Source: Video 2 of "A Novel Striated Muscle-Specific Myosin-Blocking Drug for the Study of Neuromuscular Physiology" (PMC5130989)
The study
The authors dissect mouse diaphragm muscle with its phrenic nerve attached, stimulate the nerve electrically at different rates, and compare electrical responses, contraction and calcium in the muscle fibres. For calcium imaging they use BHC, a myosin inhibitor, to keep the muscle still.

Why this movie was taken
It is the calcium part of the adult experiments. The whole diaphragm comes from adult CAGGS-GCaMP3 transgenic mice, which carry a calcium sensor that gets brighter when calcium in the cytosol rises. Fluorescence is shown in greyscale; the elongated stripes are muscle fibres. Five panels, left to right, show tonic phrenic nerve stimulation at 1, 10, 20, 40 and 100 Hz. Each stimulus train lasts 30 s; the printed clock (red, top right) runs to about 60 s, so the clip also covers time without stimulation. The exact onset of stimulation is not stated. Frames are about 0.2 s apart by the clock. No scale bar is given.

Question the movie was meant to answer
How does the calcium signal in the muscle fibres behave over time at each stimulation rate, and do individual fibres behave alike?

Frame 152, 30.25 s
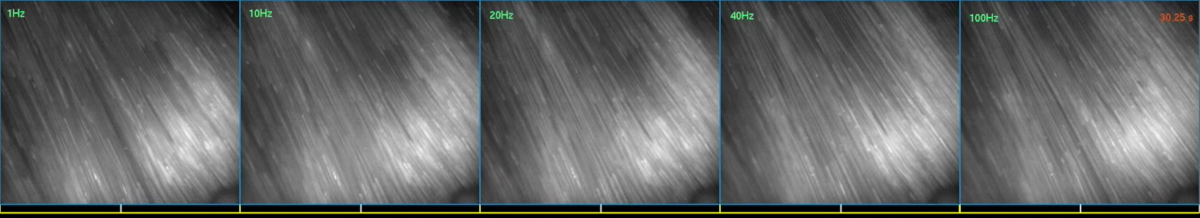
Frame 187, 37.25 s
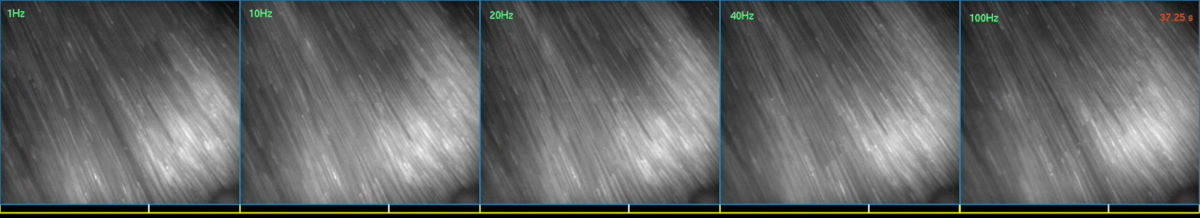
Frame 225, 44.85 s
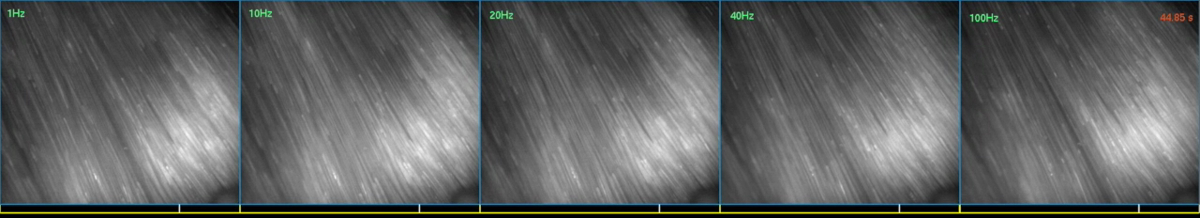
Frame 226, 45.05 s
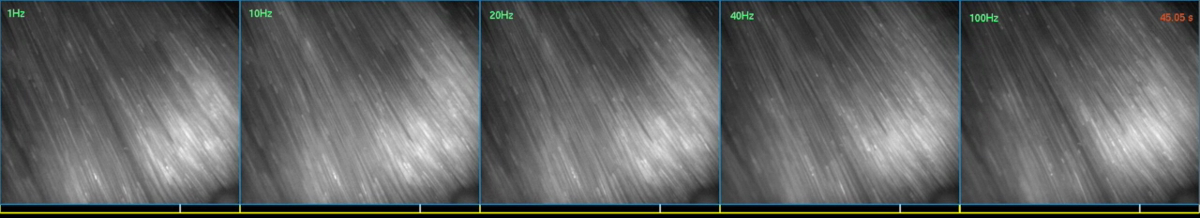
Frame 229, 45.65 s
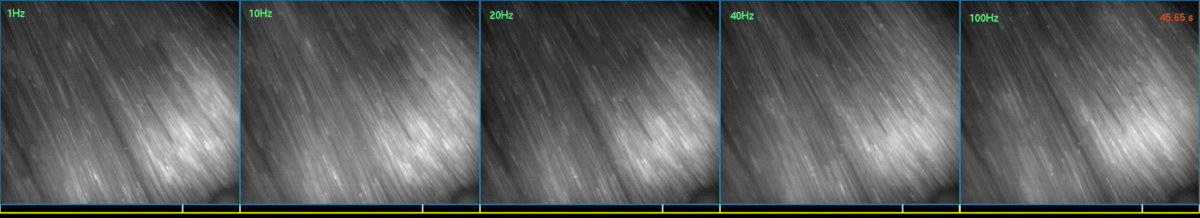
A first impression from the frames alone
Two forms of failure side by side: abrupt whole-fibre dropout and slow fade. Seen: some strips fall from about 80% to 30% of their response in about 1.5 to 3 s, along their whole visible length, while fibres beside them fade over 10 s or more and none clearly recovers. Inference: abrupt whole-length loss suits block at one junction or axon branch. A slow fade suits growing numbers of skipped impulses, membrane inactivation or less calcium released per impulse. If separable, one recording would contain two sites of fatigue. Overlapping fibres that fail at different times could imitate a slow fade.

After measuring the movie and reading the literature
Some tiring muscle fibres quit suddenly, others fade
When the nerve to one mouse diaphragm was driven at 100 Hz, 6 of 24 measured fibre positions lost most of their calcium signal in under two seconds while the others faded over 5 s or more, but whether these are two different failures or one failure at different speeds is untested.

The cause is not settled by this movie. No spikes were recorded in the imaged fibres, the muscle was not stimulated directly after dropout, and there is one field of one muscle. What follows separates what is seen from what is inferred.

Seen: at 100 Hz, 6 of 24 measured fibre positions fall from 80% to 30% of their calcium response in 1.6 s or less, while 18 of 24 take at least 5.6 s or never finish. Two isolated fibres, 118 and 138, hold a plateau for about 13 s and then drop, mostly in about a second; stopping the nerve gives the same fall in 0.6 s. The drop is nearly simultaneous along all of 118 and the middle of 138. Isolated fibre 185 fades over 6.6-9.6 s, alike along its length and unchanged in width. Drift, saturation, repeated frames and loss of focus do not explain this. The two clusters hold with and without hand grouping, though unfinished fades and repeated bands weaken the statistics.

Two details of the first report change. The drops are faster than stated, and fibres can recover briefly: 185 flickers in step along its length before going dark. Overlap does imitate slow fading in the dense bundle.

Inferred: two sites of fatigue. The 40 Hz run is the useful test, and it is mixed. Fibres 118 and 138 fade first and then fall steeply, while static contrast is steady, and the paper's 40 Hz spikes are still nearly all transmitted when the fade begins. That favours a loss of calcium per impulse before transmission failure. But only 4 of 6 abrupt positions tested fade first, and 18 of 34 bands in the slow group barely fade by the same time. The slow loss at 40 Hz is therefore not the general partner of the slow loss at 100 Hz. A single mechanism, missed impulses building up at different speeds, is almost as likely, and 185's flicker fits it. Abrupt loss could also arise within the muscle, since coupling can fail suddenly as spikes shrink. Junction and axon-branch block cannot be told apart.

The source paper already reports three groups by time of spike failure, intermittent flashing and uneven calcium loss. What remains new is the shape of single-fibre calcium loss in neighbours. The embryonic movie cannot test it.

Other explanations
1. One mechanism, varying in speed: transmission failure everywhere, missed impulses accumulating quickly in some fibres, slowly in others (about 40%). For: intermittent failure and three failure-time groups in the paper (Figures 2A, 3A,B); the flicker in u=185; the uneven 40 Hz result above. Against: in isolated 118 and 138 the 40 Hz fade begins at 28-30 s, about 10 s before the recorded 40 Hz spike failures. Not excluded at 100 Hz.

2. Overlap of fibres dropping at different times imitates slow fades (about 10% as the whole account; real for part of the dense bundle). For: at u=84-86 lower rows fall in 1.2 s, upper rows in about 9 s, with a step at 22.7 s; the halves of u=197 differ. Against: isolated u=185 fades alike in all bands. Strictly, the case against rests on 1 fibre.

3. Sensor nonlinearity makes a steady loss of impulses look abrupt. 20/100 Hz ratio vs largest 2-s drop: rho=-0.35, p=0.015 over 49 non-independent bands; 10/100 p=0.14; 40/100 p=0.37. Against duration (30 bands): 10/100 p=0.58, 20/100 p=0.09, 40/100 p=0.02 (rho=-0.42). Mixed; not excluded as a contributor to rival 1.

4. Sudden excitation-contraction failure inside the muscle as spikes shrink: known in mouse muscle, would also give an abrupt whole-fibre loss. Not tested.

5. Drift, bleaching, focus, codec: rejected. Dips every 6 s are compression artefacts; whole-field dips at 10 and 40 Hz are common to all fibres.

6. One failed axon branch: 118, 131 and 138 fall within about 1 s, but 86 and 92 fall 3-6 s earlier. Undecided.

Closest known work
Nearest: PMC5130989 (the source, opened): same muscle, same stimulation, three groups by time of spike failure, intermittent failure, non-uniform calcium loss. Left as new: the shape and duration of single-fibre calcium loss in neighbours (6 of 24 positions abrupt), near-simultaneous loss along two fibres, and coherent end flicker in one slow fibre.

PMC5798932 (opened by passages; same laboratory, neonatal diaphragm): several spike-failure profiles at 40 Hz; in P2ry1 mutants spikes become smaller and broader while time to transmission failure is unchanged, so spike loss and spike weakening are already treated separately. Muscle calcium there is reported as field-level decay in the passages read.

PMC8730720 (opened by passages): excitation-contraction coupling in mouse muscle fails suddenly over a narrow range of resting potential. Abrupt calcium loss need not be junctional. Differs: high potassium, no nerve-driven fatigue.

PMC6060763 (not opened; abstract opening only): tetanic calcium falls in fatigue of directly stimulated single mouse fibres.

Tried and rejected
'Each fibre carries both processes' was my first reading; narrowed after a check (2 of 6 abrupt positions and 18 of 34 slow bands show little 40 Hz fade at 38 s). Fibre-type readout: abrupt fibres seemed nearly silent at 10 Hz in a check, largely from panel misregistration of 1.5-4 px; registered, isolated abrupt fibres respond at 24-37% of the 100 Hz level and slow 185/197 at 33-37%. Registration remains imperfect (high-pass correlation 0.38-0.44 for 1-20 Hz, 0.74 for 40 Hz), so cross-rate ratios are approximate. Pure overlap for every slow fade: rejected on u=185 only. Discrete steps within the main fade: no clear evidence (half-to-half r=0.81 at 28-35 s, but 0.93 at baseline). Local background over-subtraction drives u=138 below zero after its fall. Eight searches found no closer paper.

